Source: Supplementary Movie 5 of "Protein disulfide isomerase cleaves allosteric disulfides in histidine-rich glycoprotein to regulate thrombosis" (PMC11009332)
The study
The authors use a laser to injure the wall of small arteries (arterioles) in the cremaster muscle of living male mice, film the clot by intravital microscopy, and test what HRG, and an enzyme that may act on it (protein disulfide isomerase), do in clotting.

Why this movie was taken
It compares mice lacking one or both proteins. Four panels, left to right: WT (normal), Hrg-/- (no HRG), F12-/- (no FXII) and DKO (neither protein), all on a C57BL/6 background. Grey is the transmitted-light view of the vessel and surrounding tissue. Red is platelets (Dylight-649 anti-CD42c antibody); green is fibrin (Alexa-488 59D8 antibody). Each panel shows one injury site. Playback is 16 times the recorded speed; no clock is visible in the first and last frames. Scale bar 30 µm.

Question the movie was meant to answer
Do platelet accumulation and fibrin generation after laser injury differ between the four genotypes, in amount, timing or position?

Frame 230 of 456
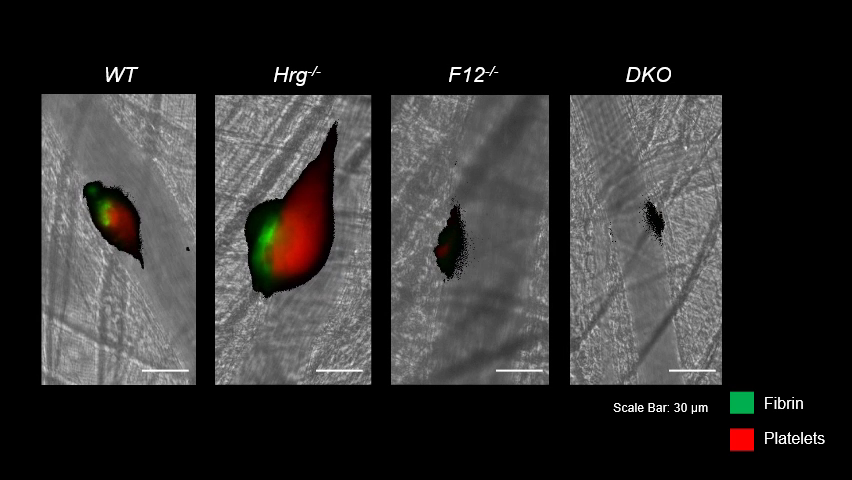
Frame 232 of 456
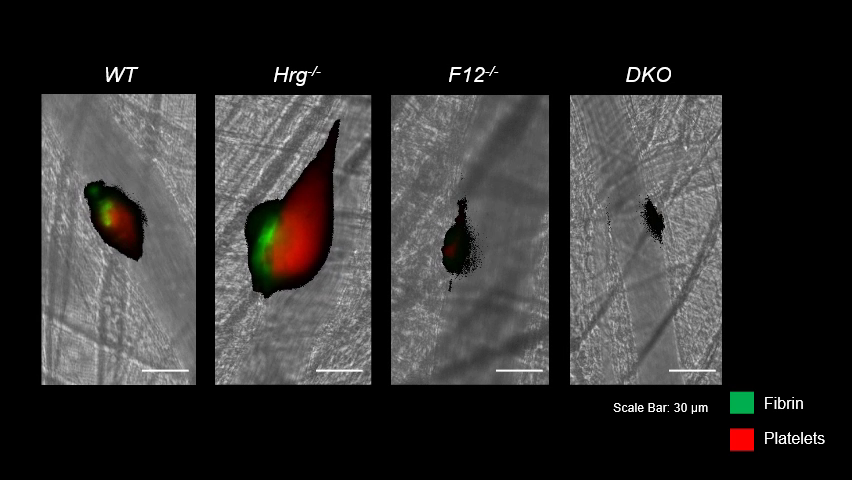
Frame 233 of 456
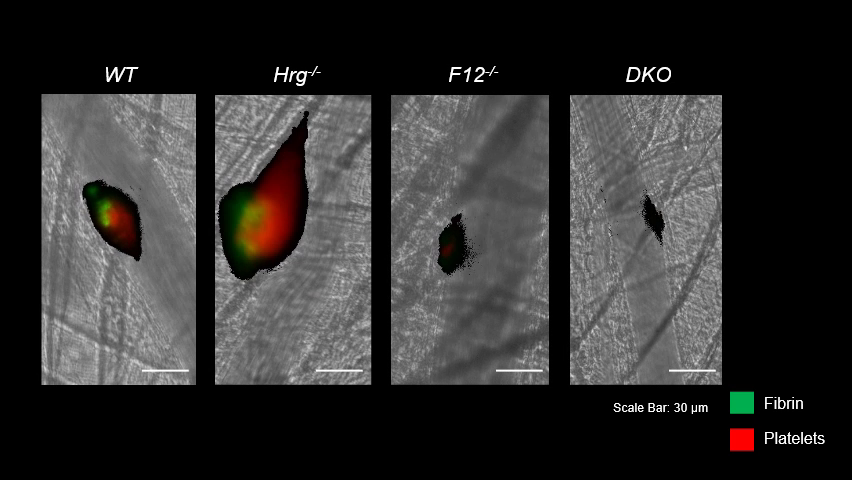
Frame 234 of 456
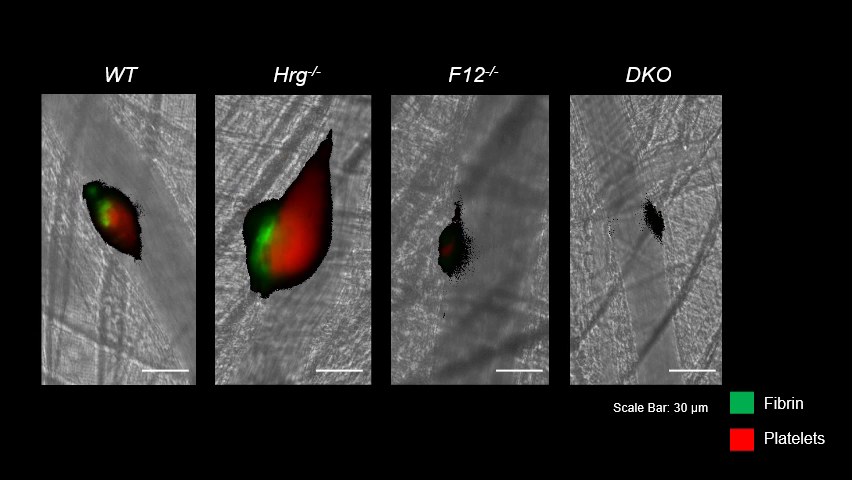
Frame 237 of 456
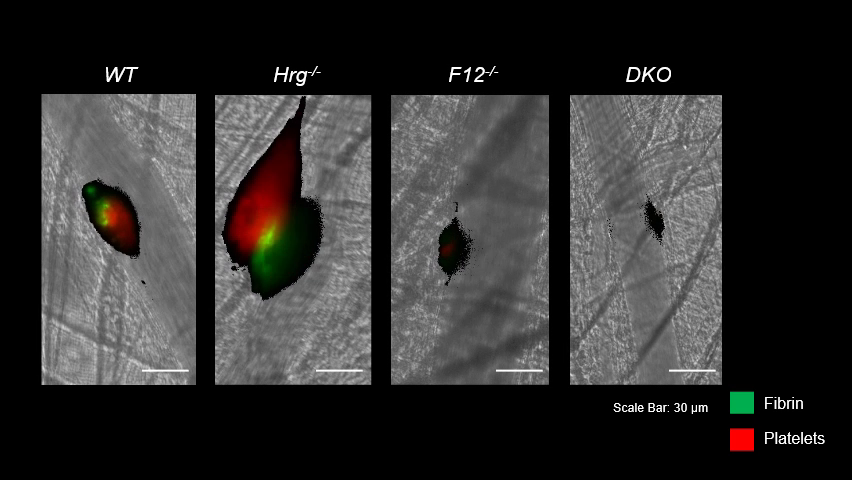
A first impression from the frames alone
Fibrin gathers at the end of each clot opposite the platelet tail, apparently the upstream end, in all four genotypes. In WT, tails and shed patches run one way along the vessel while the fibrin lobe and spots lie at the opposite end. In Hrg-/-, the tail runs along the vessel while fibrin lies on the wall side and lengthens toward the opposite, pointed end. The F12-/- strand mostly extends from one end and its late fibrin spot forms near the other. The DKO spot also lies at one end of its deposit, with at least one patch beyond the other end (frame 325), although small patches also appear past the fibrin end. The notes describe a wall-to-lumen split; this would be a second axis, along the flow. It could arise if thrombin and tissue factor stay fixed at the injury while platelets are carried and accumulate downstream. If it holds without HRG or FXII, amount would depend on genotype and layout would not. Flow direction is inferred from tails and shed patches, not measured.

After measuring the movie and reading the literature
Late fibrin sits opposite the clot's platelet tail
Late in six filmed mouse clots, one from a normal mouse and five from mice with little or no HRG, factor XII or both, fibrin was centred toward the end away from the platelet tail; that this end is upstream is likely but was not measured.

A laser-made clot in a small artery has a wall side, a lumen side, and an upstream and a downstream end. The first reader proposed that fibrin gathers at the end opposite the platelet tail in all four genotypes. The deciding test, flow direction, could not be run: shed patches move both ways about equally. I therefore measured only whether fibrin lies away from the tail.

Late in the film it does in 6 of 6 clots, one or more per genotype. In WT the gap grows from 8 to 20 px, about 13 um, and in Hrg-/- it is 17-30 px. In F12-/- it is absent before about frame 250 and ends at about 3 um. In DKO it is about 9 um, between two tiny deposits, and measurable only from about frame 314. Both F12-/- panels of Movie 4 agree, at about 9 and 6 um. So the claim holds over the whole stated window in 2 of 4 genotypes.

Some measures disagree. The brightest fibrin spot in Hrg-/- lies toward the tail. WT patches reverse late, and early DKO patches lie on the other side. In a Movie 1 panel given a platelet blocker the red tip changes ends, so a tail is an unsafe flow marker. A colour offset is excluded, because its direction differs between panels and changes with time.

The proposed cause, fixed fibrin with platelets carried downstream, fits 1 of 6 clots (WT after frame 182). In 3 of 6 fibrin itself shifts away from the tail; in the Movie 4 control, platelets retreat toward fibrin. Late fibrin also lies beyond the first visible signal in 6 of 6. I favour fibrin building on the wall and on the end away from the tail, at about 50%. A wall-to-lumen split seen at an angle, at about 30%, is the main rival: 5 of 6 clots show a wall-side shift too, though the shift along the vessel is larger in all six late on. Thrombin and tissue factor were not imaged.

The paper shows the two colours in separate strips to 120 s and plots amounts, not position. In the same injury model, a modelling study places thrombin generation in the upstream half of the injury, and another finds procoagulant lipid on the wall. The layout is thus expected. What is left as new is seeing it, late, in clots lacking HRG, factor XII or both, in one to three author-selected clots per genotype. Many injuries with measured flow and a marked laser point would settle it.

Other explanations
1. Wall-to-lumen split seen obliquely, platelets bent downstream, no special upstream thrombin. For: fibrin also lies on the wall side in 5 of 6 (not F12; wall judged by eye), and in Hrg-/- the sideways part exceeded the axial one in 182-250 (23 v 17). Against: late axial part larger in 6 of 6. About 30% as the sole cause.
2. Platelet loss or rearrangement, or antibody access from the upstream face. For: WT red falls 194938 to 62776 while green rises 37936 to 107072 (frames 150-455); M4 ctrl gap shrinks as platelets retreat. Against: offset present by frame 100 in WT and Hrg-/-. About 12%.
3. Colour misregistration. WT is turned 180 deg between movie and Fig. 7f, but fibrin and patches turn together, and the vector varies between panels and with time. Under 2%.
4. Chance or selection. Six like signs is 1/64 one-sided only if direction was set independently; in F12, DKO and M4 HRG siRNA it was weak, and the authors chose the sites. About 6%.

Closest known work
Nearest opened: PMC13004377 (passages). A model calibrated on published videos of laser injury in mouse cremaster arterioles fits best with thrombin generated in the upstream half of the injury. Same: injury model and upstream bias. Differs: thrombin and platelet core, not fibrin staining; no HRG or FXII knockouts. Left as new: the late fibrin offset in clots lacking HRG, FXII or both.
PMC10231993 (opened): phosphatidylserine lies on the vessel wall, proximal and distal to the injury, not in the platelet mass. Same: wall-side procoagulant surface. Differs: no upstream bias.
PMC6899896 (opened): discusses fibrin forming without appreciable platelets in this model. Differs: no layout along flow.
PMC2861630 (opened): FeCl3 veins, thrombin and fibrin(ogen) spread over the thrombus. Differs in vessel and layout.
PMC11809661 (opened): no position words found.
Falati et al. 2002 Nat Med (not opened; cited): from memory, tissue factor accumulates at the upstream and thrombus-wall interface. A lead only.
PMC3591806, PMC4162104, PMC8952187: not in the open collection.

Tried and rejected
Flow from shed patches: steps split about evenly. Flow from red cells: about 0.5 s per frame (456 frames v about 225 s in Fig. 7g, inferred), too slow. Fixed fibrin with drifting platelets: fits 1 of 6 clots, so dropped as the general cause. Fibrin anchored at the first signal: not supported. Brightest-pixel offset: noisy, and opposite in Hrg-/-. Movie 4 HRG siRNA segmentation and Movie 4 patch areas failed on panel edges; centroids redone inside a region. DKO failed at the first threshold and was redone lower. Fixed colour offset rejected.

